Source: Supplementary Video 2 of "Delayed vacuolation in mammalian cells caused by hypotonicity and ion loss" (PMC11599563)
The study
The authors examine how cultured mammalian cells and their watery internal compartments (vacuoles) behave during long exposure to hypotonic media or media of altered ion content, and whether volume-regulated anion channels, chloride and sodium play a part.

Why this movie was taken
It is the hypotonic condition for unmodified human immortalised C28/I2 chondrocytes; companion movies show the normotonic control and LRRC8A-knockout cells. The medium was diluted 1:3 with sterile deionised water (33% medium). Single panel, transmitted-light phase contrast, no fluorescent marker. In positive phase contrast, watery compartments of lower refractive index than the cytoplasm look bright, and denser material looks dark. Images were taken every 3 min on a live-cell imaging station; frames repeat in the file. The printed clock runs from 0 to 1362 min, and its zero is about 20 min after dilution. Recording was interrupted at 46–52 min for manual refocusing. Scale bar 100 µm.

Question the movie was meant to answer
How do the cells' movement, edges, size and internal compartments behave over about a day in hypotonic medium?

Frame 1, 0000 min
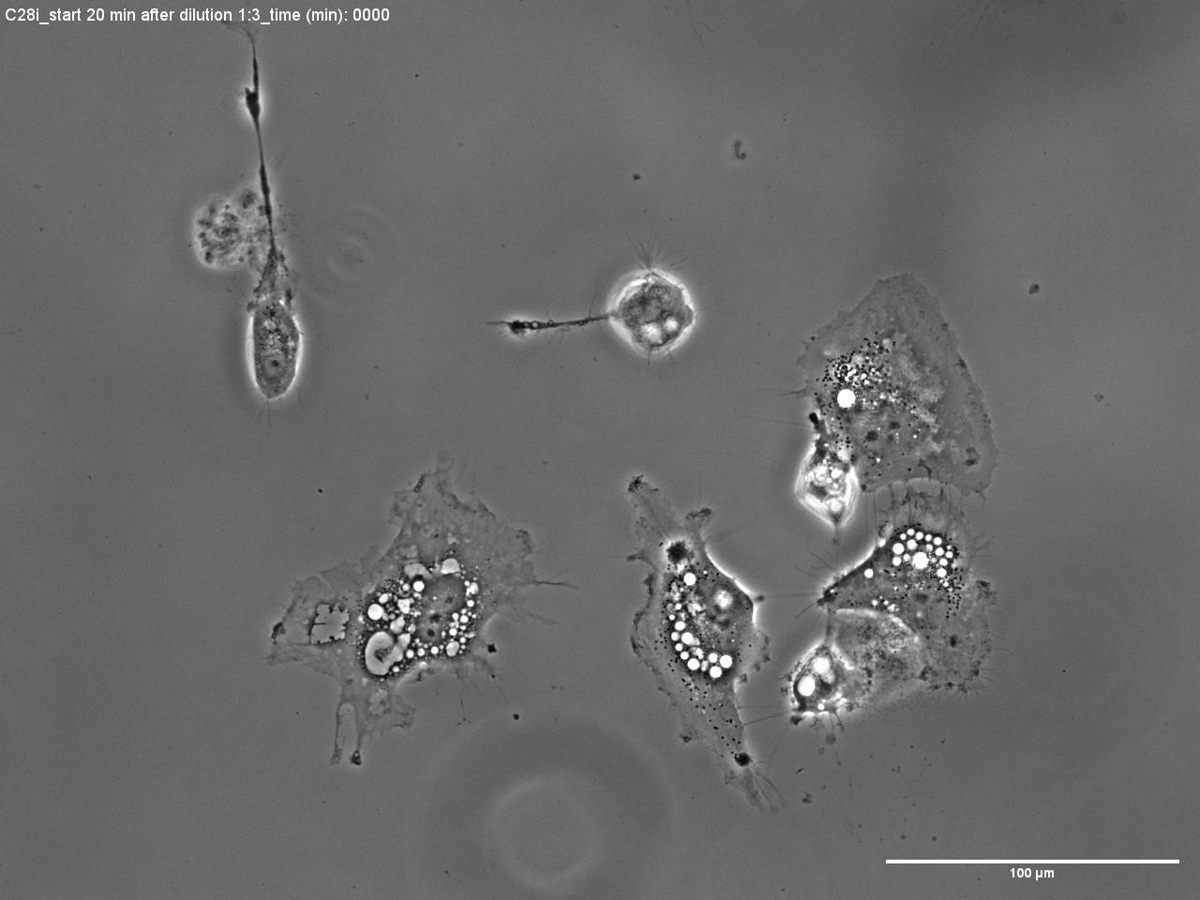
These are human chondrocytes spread singly or in small groups on a culture surface, each a water-permeable membrane around salts, proteins and organelles, braced by an actin cortex and adhesions. Diluting the medium to one third draws water in. In this cell line in suspension, a milder dilution opens swelling-activated chloride currents of the kind LRRC8A channels carry, and volume has recovered only partly after an hour [PMC7691427]; chloride, organic osmolytes and potassium are thought to leave, with water following. The movie asks what a day of stronger dilution does to these cells and to their watery compartments.

At clock zero the cells are about 20 minutes into the challenge, so the fastest swelling has gone unrecorded. Several already carry many round, phase-bright vacuoles, clustered around the nucleus and up to several micrometres wide, while their outer lamellae stay thin and mostly free of them. Without a pre-dilution frame, I cannot say how many are new; swollen endosomes or lysosomes are a likely source. The small dark granules are denser bodies, possibly lipid droplets. Most spread cells keep broad lamellae, and fine fibres bridge neighbours or fringe their edges, suggesting recent retraction. Others are compact or rounded, two trailing long thin processes, one with a granular body, probably a dead cell's remains, beside it.

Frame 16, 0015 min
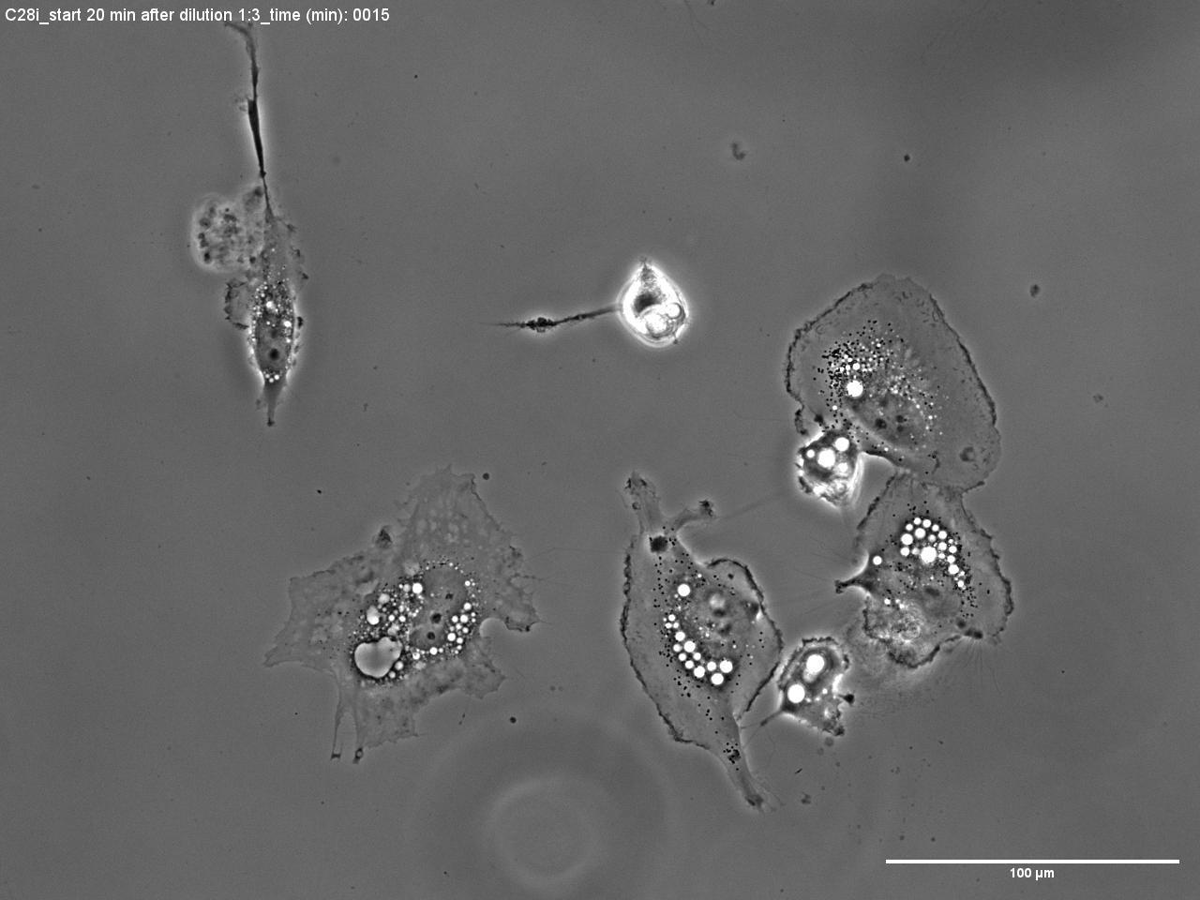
The chondrocytes are re-extending their edges, so the retraction suggested at clock zero is giving way to spreading. In the central and right-hand cells, the spiky margins become smooth, convex fronts with dense rims, and a lamella fills the central cell's concave side within about 6 minutes. Those rims are probably actin-rich ruffles driven by branched polymerisation at the membrane, perhaps as cortical tension and volume readjust; area alone cannot show whether volume has recovered. The upper left cell also flattens from a compact spindle, and small bright vacuoles appear around its nucleus, either newly swollen or simply revealed by thinning. The rounded cell with a thin process stays rounded.

The vacuole clusters largely persist, so spreading does not require their clearance. The large lower left cell is an exception: an irregular clear area in its lamella disappears within 6 minutes, through compartment collapse, fusion with the surface, or closure of a gap. Its largest vacuole remains, but becomes rounder.

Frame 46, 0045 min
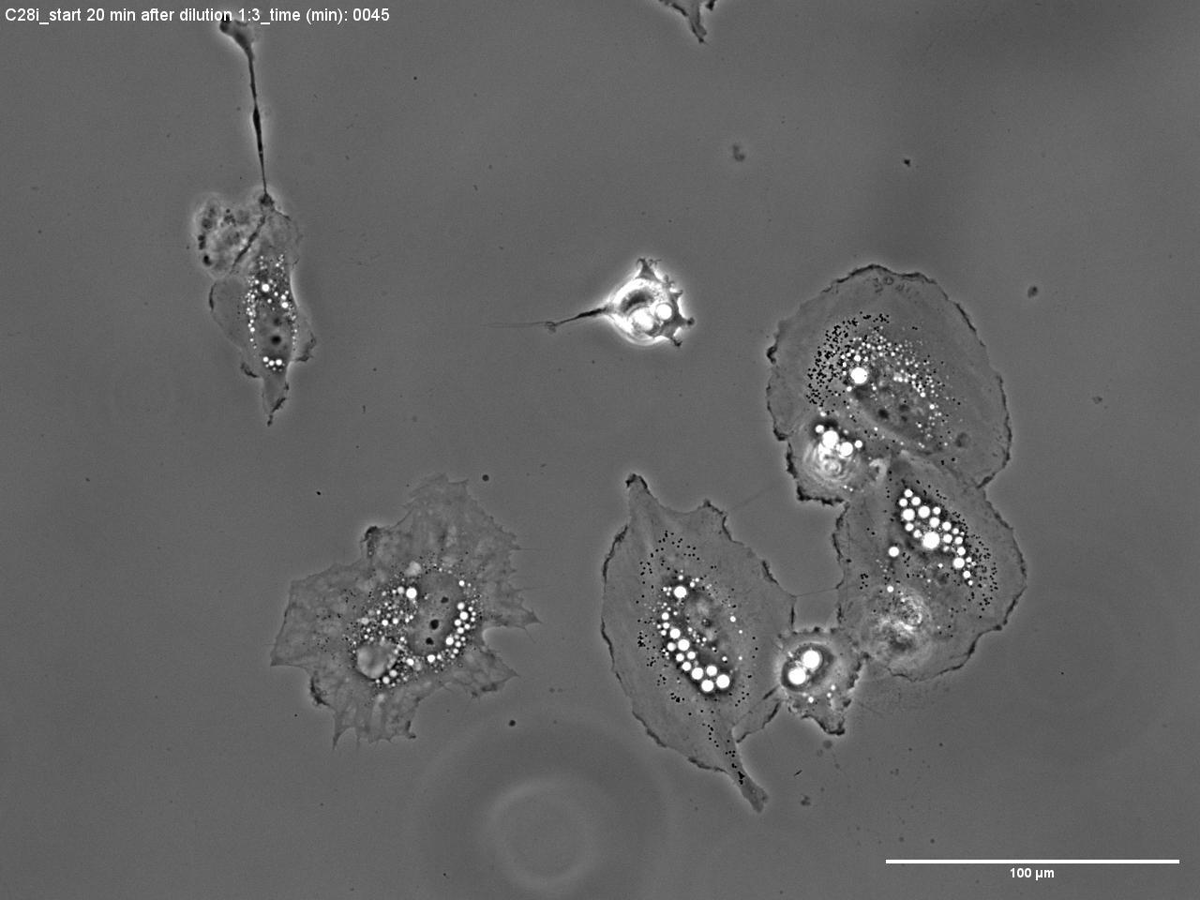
The chondrocytes keep converting retracted, spiky shapes into broad, flat lamellae, and the compact cells now join in. The central cell's lamella fills the notch between its upper processes, absorbing the side arm. Lower on the right, a neighbour engulfs its own spike in the same way. The small, bright cell beneath the upper right cell flattens and spreads steadily. The rounded cell responds least: small protrusions tip its upper and far sides by about 27 min and multiply by 45 min while its long process shortens, yet its body stays round. The upper left cell pushes a ruffle across the granular body beside it from about 36 min. Protrusion probably outpaces retraction as membrane tension and the cortex readjust, although ordinary spreading after a disturbance would look similar.

The vacuoles behave differently from cell to cell. Large clusters persist and rearrange in the central and right cells, while more small, bright vacuoles become visible around the upper right cell's nucleus, through swelling or thinning. In the lower left cell, the largest vacuole shrinks and fades gradually, favouring flattening or water loss over sudden bursting, though focus drift may contribute to the fading.

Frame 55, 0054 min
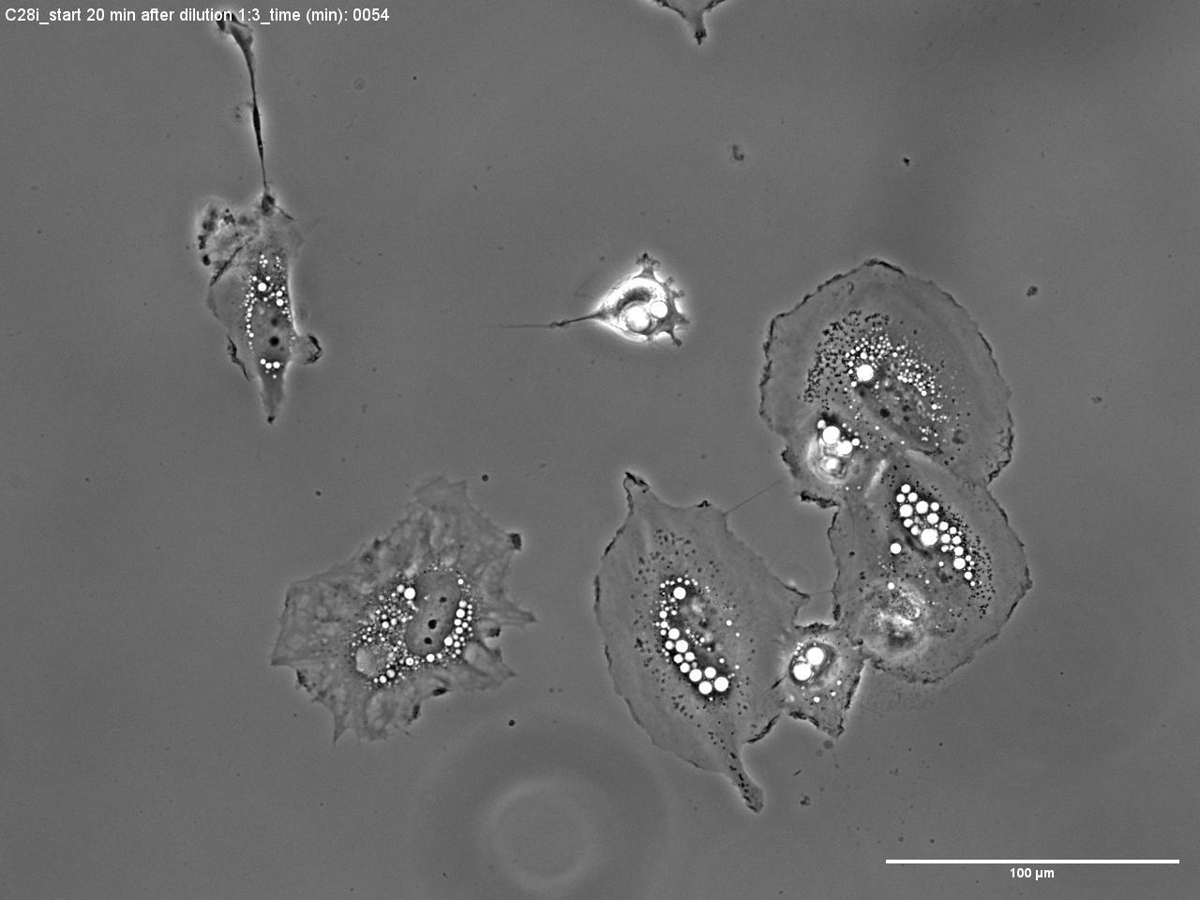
The chondrocytes keep advancing their edges while their vacuole clusters hold steady, so about 75 minutes after dilution the cells can remodel their periphery without emptying or disrupting these compartments. The central cell pushes its right side toward its small neighbour, and the upper right cell's left margin advances slightly behind dense, ruffled rims. The upper left cell raises a rounded ruffle on its right flank. The rounded cell keeps its short protrusions but still does not flatten, so its adhesion or cortical tension probably limits it more than in the others.

In the central and right cells, the large vacuoles keep nearly the same order and size, suggesting that their membranes are close to osmotic balance on this timescale. In the lower left cell, the largest vacuole is smaller and irregular even after refocusing, which strengthens the case for real water loss or deflation. The refocus itself probably accounts for the paler granules and for the extra vacuole now visible in the small cell beneath the upper right cell.

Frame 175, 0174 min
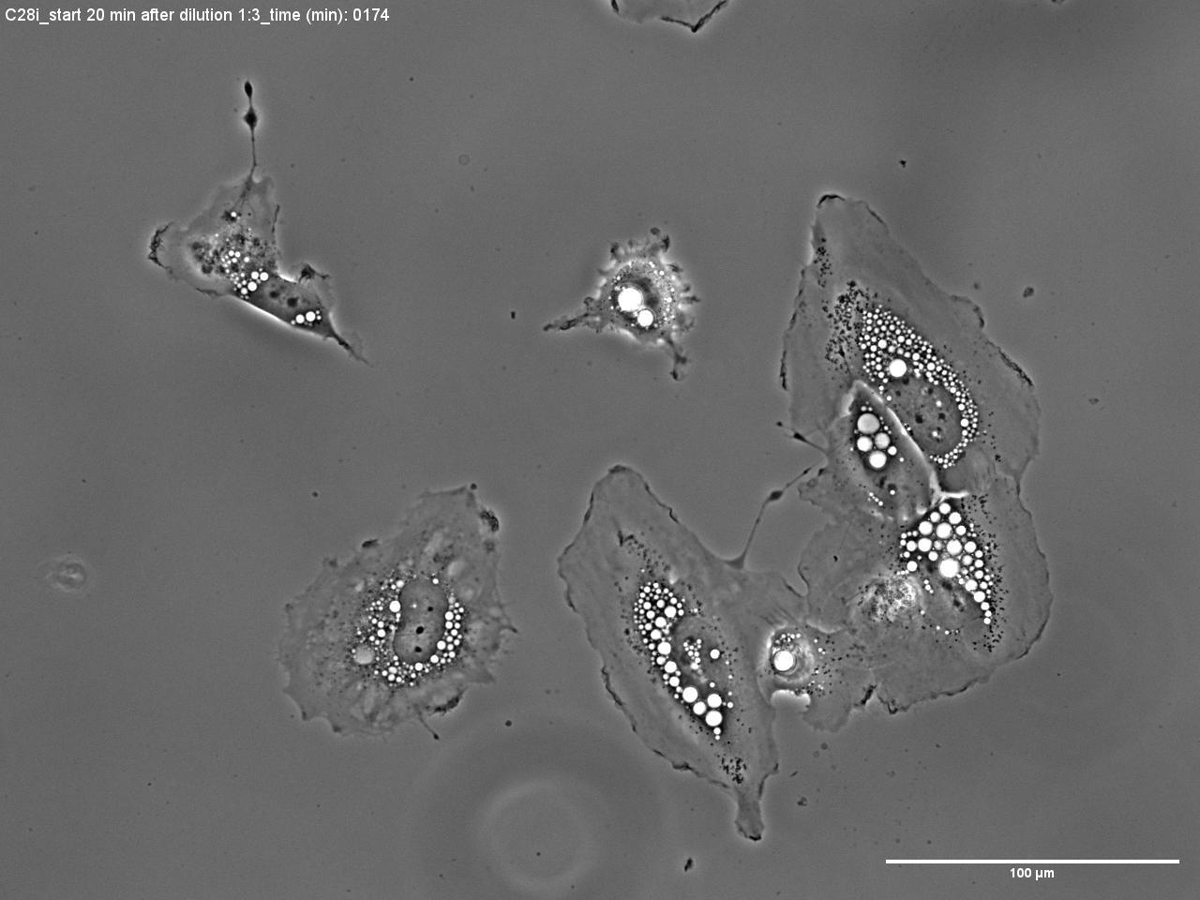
The chondrocytes are now enlarging their vacuole system while their edges keep moving. In the upper right cell, the tiny vacuoles beside the nucleus become a packed crescent of distinct, wider spheres, more than doubling their projected area, and the dark granules gather outside it. The central cell adds small vacuoles to one end of its chain, gaining about half as much area again, and the right cell's cluster becomes fuller. The lower left cell's vacuoles barely change. Growth this late outlasts the initial water influx, so ions, probably sodium and chloride, may be entering endosomes or lysosomes with water following; fusion could also contribute. The near-balance I suggested at 54 min therefore held only briefly.

Individual cells also change shape. The upper right cell elongates away from its neighbours. The upper left cell turns as its long tail shortens into a beaded thread, and it draws the granular body onto its own centre, so that vacuoles and dark material intermingle; this may be engulfment, though overriding would look alike. The rounded cell loses most of its bright halo, flattens over a ruffled fringe and shows many small vacuoles around its two large ones, so its block to spreading was temporary.

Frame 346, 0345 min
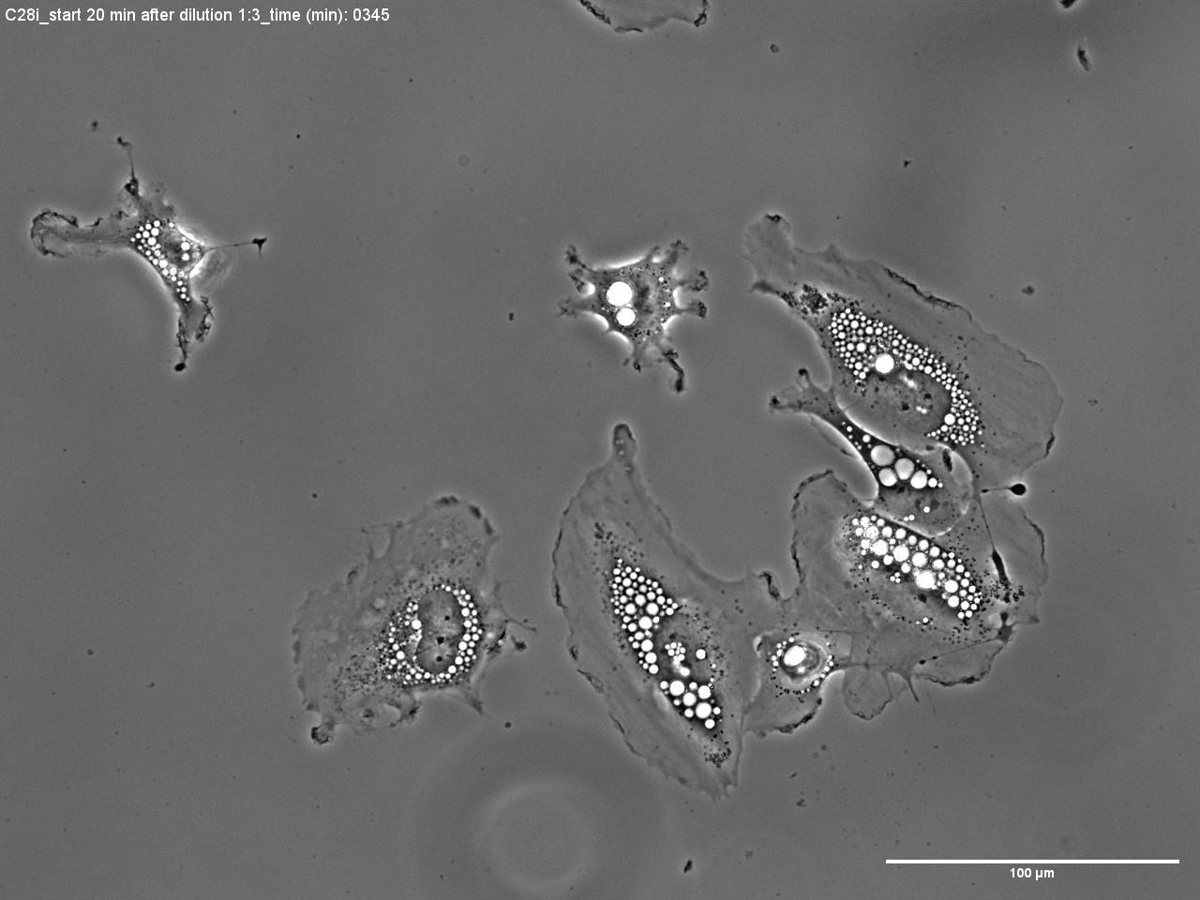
The chondrocytes go on enlarging their vacuole systems while reshaping their edges, so nearly six hours of dilution has stopped neither process. The upper right cell's crescent broadens into a packed field of larger spheres, both it and the central cell gaining roughly a third more vacuole area, and the lower left cell's vacuoles close into a nearly complete perinuclear ring after its pale, deflating vacuole disappears. Slow growth across many separate compartments fits continued ion and water entry better than fusion alone, which should lower their number. The right cell's cluster mainly stretches into a band as the cell reshapes, so its change need not be growth.

The upper left cell's granular material breaks up between about 186 and 246 min while bright vacuoles multiply around its nucleus, so engulfed material may feed some of them. That cell then contracts and repeatedly sends out competing arms. The upper right cell draws out a tail over the right cell, then retracts it, leaving beaded threads. The central cell loses its lower tail and later narrows its opposite tip. The formerly rounded cell becomes star-shaped, with concave edges between what are probably adhesion points, so I overstated its recovery at 174 min: it spreads only partly.

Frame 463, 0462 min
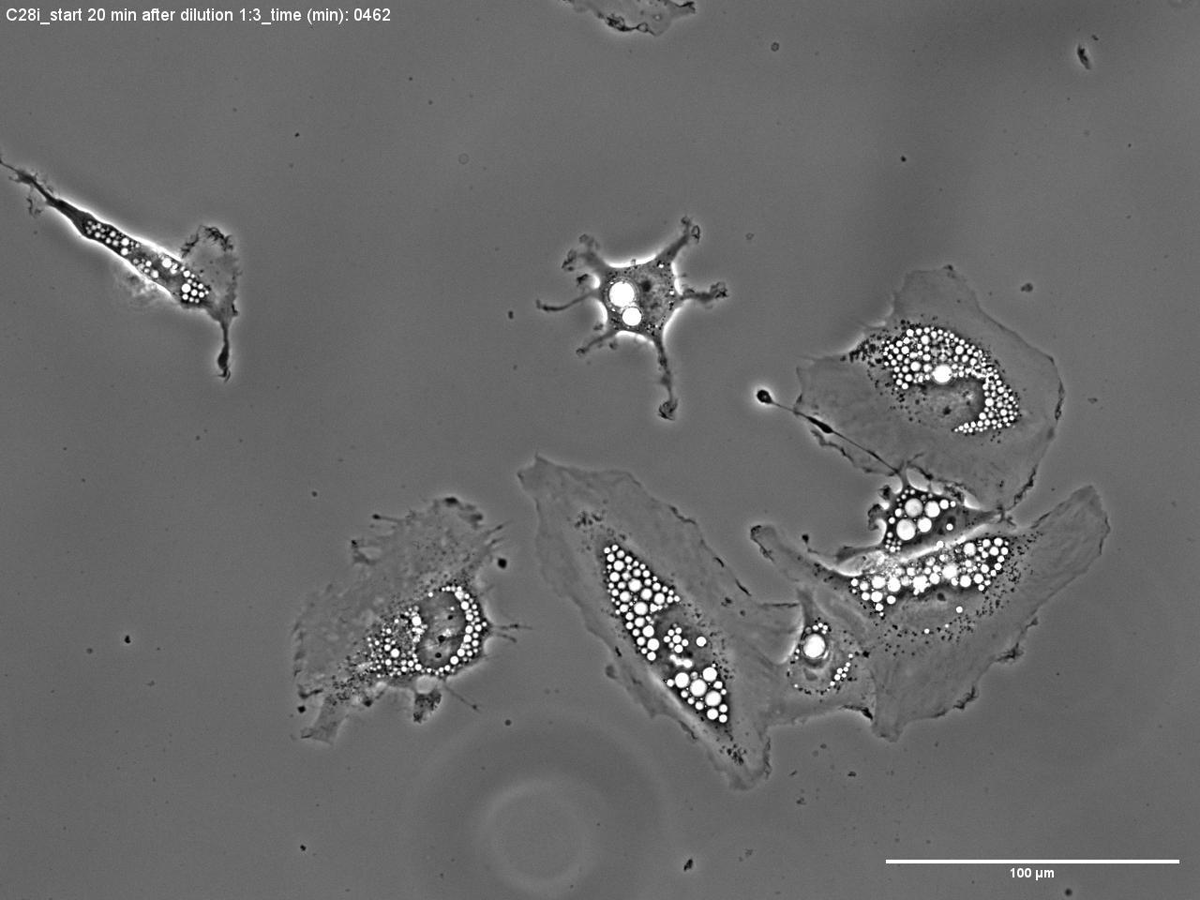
The chondrocytes redistribute their cytoplasm and adhesions while their vacuoles keep filling more slowly. The central and upper right cells each gain nearly a fifth in vacuole area over two hours, and the lower left cell hardly changes, so the gain is a property of particular cells. In the central cell the vacuoles keep nearly the same order but become wider, although the cell withdraws its narrow upper tail and then pushes a broad lamella the same way. Widening of many separate vacuoles points to water entry into each.

The small cell beneath the upper right cell contracts most. Its broad process thins to a beaded thread, and its body draws up into a thick, bright-edged mound with the vacuoles crowded together, probably because actomyosin contraction outpaces adhesion. The right cell turns and extends a lamella away from it. The upper right cell slowly pulls in its pointed tail and becomes broad and polygonal, while the upper left cell resolves its competing arms into a moving spindle. The star-shaped cell's arms lengthen and thin around two persistent large vacuoles, and its scattered small ones have almost all gone, so it is still not spreading and not adding vacuoles.

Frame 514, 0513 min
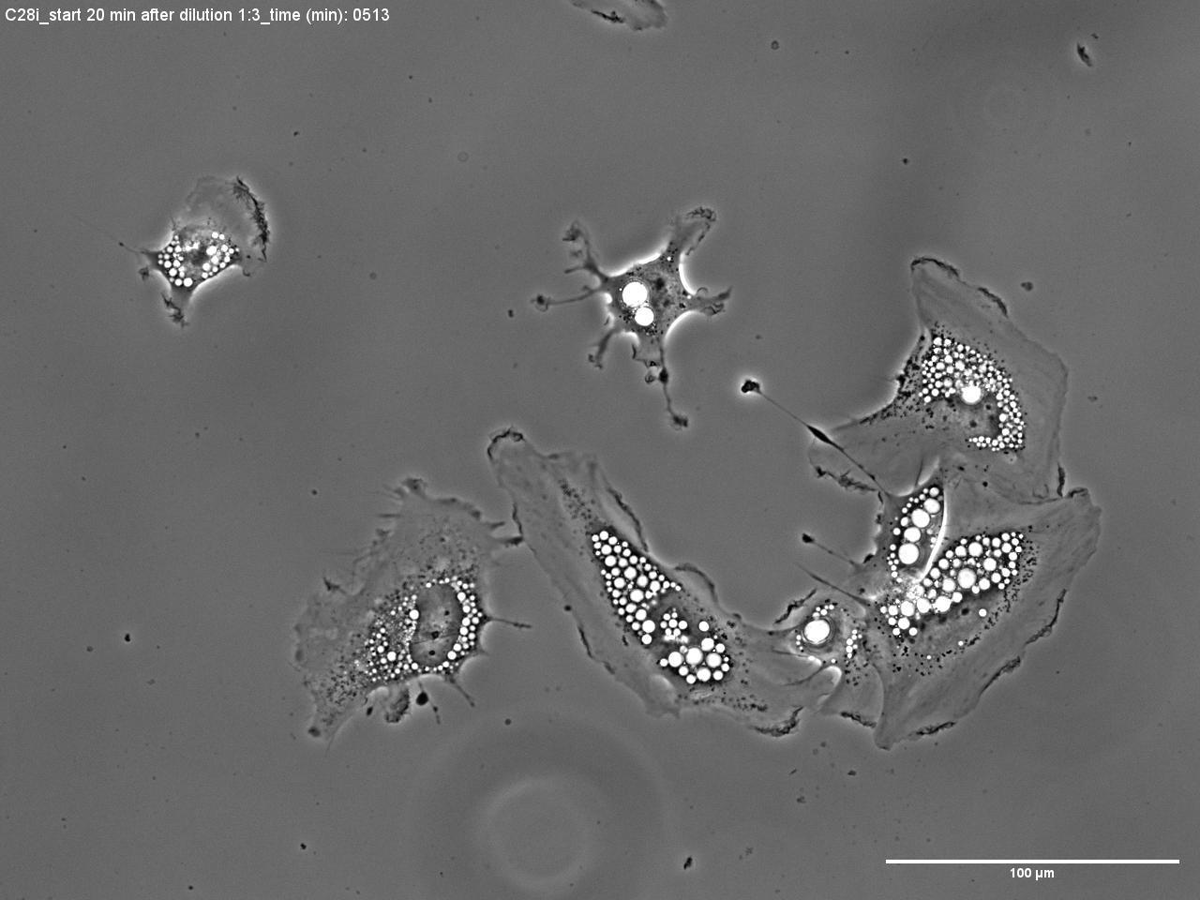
The chondrocytes are turning and retracting their rear ends, while their vacuoles move as cargo and gain at most about a twentieth in area over these 50 minutes. The upper left cell pulls in its long tail mostly within the first half hour, then fans out a ruffled lamella at the opposite end. Its vacuoles gather around the nucleus, so their crowding need not mean new ones. Rear adhesions probably release under actomyosin tension.

The central cell withdraws its lower tail and spreads beneath its small neighbour. Its lower vacuoles regroup from a chain into a rosette at similar sizes, so cell shape governs their packing. The right cell loses its arm, leaving threads, and its vacuole band shortens into a wedge. The mounded cell swings upright and regains a narrow lamella, so its contraction is partly reversing. Late in the interval, the upper right cell pulls in one flank, crowding dark granules there, while its upper tip advances. The star-shaped cell keeps its arms and both vacuoles.

